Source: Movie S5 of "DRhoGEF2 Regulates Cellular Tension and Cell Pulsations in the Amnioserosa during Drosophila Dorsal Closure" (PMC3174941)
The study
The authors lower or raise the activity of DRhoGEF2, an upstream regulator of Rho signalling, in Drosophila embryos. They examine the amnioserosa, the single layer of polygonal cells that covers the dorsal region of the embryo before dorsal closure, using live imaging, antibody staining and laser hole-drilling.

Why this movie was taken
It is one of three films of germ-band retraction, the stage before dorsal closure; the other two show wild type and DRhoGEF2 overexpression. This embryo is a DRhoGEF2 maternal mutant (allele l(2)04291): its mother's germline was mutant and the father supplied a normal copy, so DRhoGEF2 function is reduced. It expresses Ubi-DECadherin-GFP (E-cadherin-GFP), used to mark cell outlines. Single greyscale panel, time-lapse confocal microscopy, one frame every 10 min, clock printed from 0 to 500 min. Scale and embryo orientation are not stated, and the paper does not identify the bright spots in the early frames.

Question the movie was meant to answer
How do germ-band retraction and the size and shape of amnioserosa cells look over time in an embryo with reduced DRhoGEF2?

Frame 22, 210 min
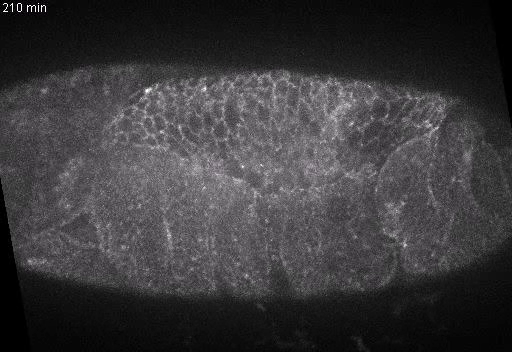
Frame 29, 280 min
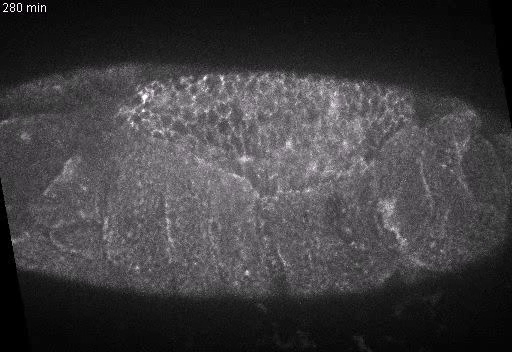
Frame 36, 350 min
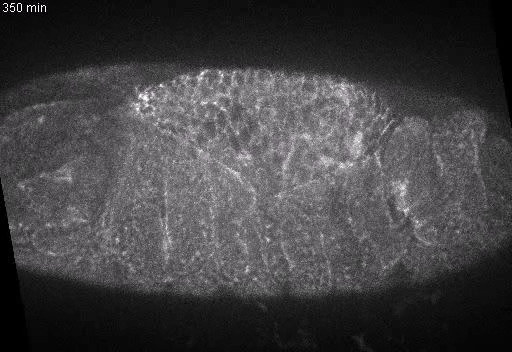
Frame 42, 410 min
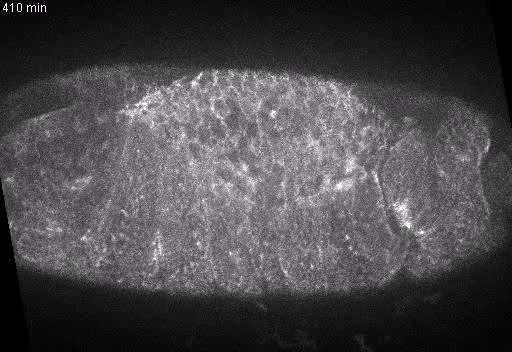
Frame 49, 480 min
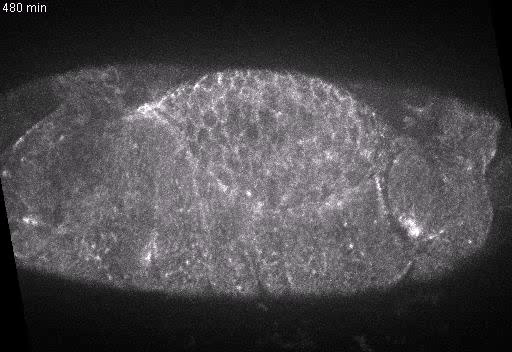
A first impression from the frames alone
The probable spiracle primordium stays an irregular streak for hours before it becomes compact. Seen: an E-cadherin-rich patch appears by about 170 min, stays ragged and elongated until at least 410 min, and becomes a short bright patch only near 500 min. The notes record rounding in about 80 min in the wild-type film. Established: spiracle cells fold inward by Rho- and myosin-dependent apical constriction. Inference: reduced DRhoGEF2 could slow this infolding more than it slows neighbouring tissue, giving a tissue phenotype outside the amnioserosa. A generally slow embryo is the main alternative.

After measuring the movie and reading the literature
Low DRhoGEF2: breathing-pore rudiment slow to round up
In one fly embryo short of the Rho activator DRhoGEF2, the bright patch that should become the tail breathing pore shortened over about three hours and was still not round, whereas in the one normal embryo filmed it rounded up in about one hour.

What is missing comes first. There is one full-length mutant film and one wild-type film. No spiracle marker, myosin, Rho sensor, depth information or Rho-independent clock is available, so the cause is untested.

The posterior spiracles are the larva's tail breathing pores. They begin as surface patches that narrow and sink inward. In wild type, E-cadherin-GFP shows a streak at 170-180 min becoming a round spot by 240-250 min. The mutant patch lies in the corresponding place beside the tail-lobe fold, so I accept it as probable spiracle primordium.

The observation holds in this film. An intensity-weighted length falls from 12.1 to 3.7 px between 180 and 240 min in wild type. In the mutant it is 13.2 px at 240 min, 9.2 at 410 and 7.3 at 500. The same shortening takes 20-30 min in one and 170-200 in the other. Blank tissue also gives large values, so I discard the mutant's frames before about 230 min; after that the signal is adequate, and degraded wild-type spots still read as small and round. The first reader's wording needs correcting: the patch shortens steadily and is still not round at the end. Its thin tail may be groove, and its bright head alone looks compact in some frames.

Is the embryo merely slow? Probably not only that. Retraction ends at about 215 min in wild type, 270 in the mutant and 380 in the overexpressor (by eye). The overexpressor's spiracle shortens from 7.6 to 3.9 px between 350 and 390 min, around its retraction end; the mutant's is elongated about 230 min after. But this control is imperfect: the overexpressor's streak was visible for some 100 min beforehand and also ends elongated, seen obliquely. The paper's Figure 3, aligned to complete retraction, helps: compact spots in one wild type, weak ragged foci in one other mutant embryo at 120 and 240 min. The searched text does not mention spiracles.

Why this happens is inference. The mutant embryo is distorted from the first frame, so failed earlier morphogenesis could hold the rudiment open without DRhoGEF2 acting there. Weak myosin and tension are shown only in mutant amnioserosa.

A specialist would not be surprised. The nearest paper I opened describes spiracle invagination defects after loss of the RhoGAP Cv-c, opposed by two apical RhoGEFs. It cites work that, from memory, includes RhoGEF2; I could not open it. I call this a real, undescribed example of a known kind: about 70% that the spiracle truly lags, about 55% that weak Rho-driven constriction is why.

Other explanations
1. Secondary distortion from failed gastrulation or a misshapen tail lobe (about 25%). For: yolk exposed at 0 min; the patch lies on a deepening groove that could stretch it and whose wall could supply its tail; the paper says gastrulation needs DRhoGEF2 and maternal mutants have several tissue defects. Against: ragged foci in the more regular embryo of Fig. 3B. Not excluded.
2. Generally slow embryo or temperature as the whole cause (about 10%). For: S5 and S6 are both slow, S6's streak stage is long (about 100 against 30 min), temperature is not stated in the Methods read, and S5's amnioserosa has barely begun to close at 500 min. Against: S5 retraction is earlier than S6's but its spiracle is later; Fig. 3 is aligned to retraction. Retraction and closure may themselves depend on Rho, so scaling is imperfect.
3. View angle and projection (about 7%). For: S6, seen obliquely, ends at the same ratio as S5 (2.1 and 2.2), so the final aspect ratio proves nothing alone. Against: the slow decline in length within one fixed view.
4. Not spiracle tissue (about 3%), or fold signal only; probable for the tail, unlikely for the head.

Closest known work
PMC5854602 (opened, passages; nearest): says cv-c RhoGAP mutants have posterior spiracle invagination defects and that Cv-c lies opposite two apical RhoGEF activators, citing Simoes et al. 2006, Development. Same: Rho regulation of spiracle invagination. Differs: a GAP, not DRhoGEF2 loss; no live timing in the passages read. Left as new at most: a live time course of slow, incomplete spiracle compaction in one DRhoGEF2 maternal mutant.
Simoes et al. 2006 'Compartmentalisation of Rho regulators directs cell invagination during tissue morphogenesis' (not found by search, not opened; from memory, a lead): RhoGEF2 and RhoGEF64C apical in spiracle cells and Rho1 needed for invagination. If it shows RhoGEF2 mutants, little is left as new.
PMC4521708 (opened, passages): spiracle Hox cascade controls Gef64C and cadherins; no DRhoGEF2 phenotype in those passages.
PMC5338918 (search abstract only): salivary gland can invaginate without apical constriction, so constriction and infolding are separable.
PMC3174941 (source, opened): phenotype visible, undescribed.

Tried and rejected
S6 fall 'from 10 to 4 px in 70 min': withdrawn, because its 270-320 min values (SNR about 3-3.5) equal blank tissue (11.3 px); only 350-390 is used. S5 shape before about 230 min: dropped for the same reason. Half-height segmentation as a time course: rejected, alternates between head and streak. Noise as the cause of S5's length after 240 min: tested by degrading wild-type frames and rejected. Small windows isolating the head: ambiguous, compact at 360 but long at 390-430. S6 upper spiracle: not measured because of debris. S4 lower spiracle: measurable only from 230 min, already compact (4.0-5.3 px from 230 at the main threshold). Mutant S2: not scorable. Fig. 3 could not be measured numerically (files not in the sandbox). The 2006 primary paper was not retrieved in the searches.

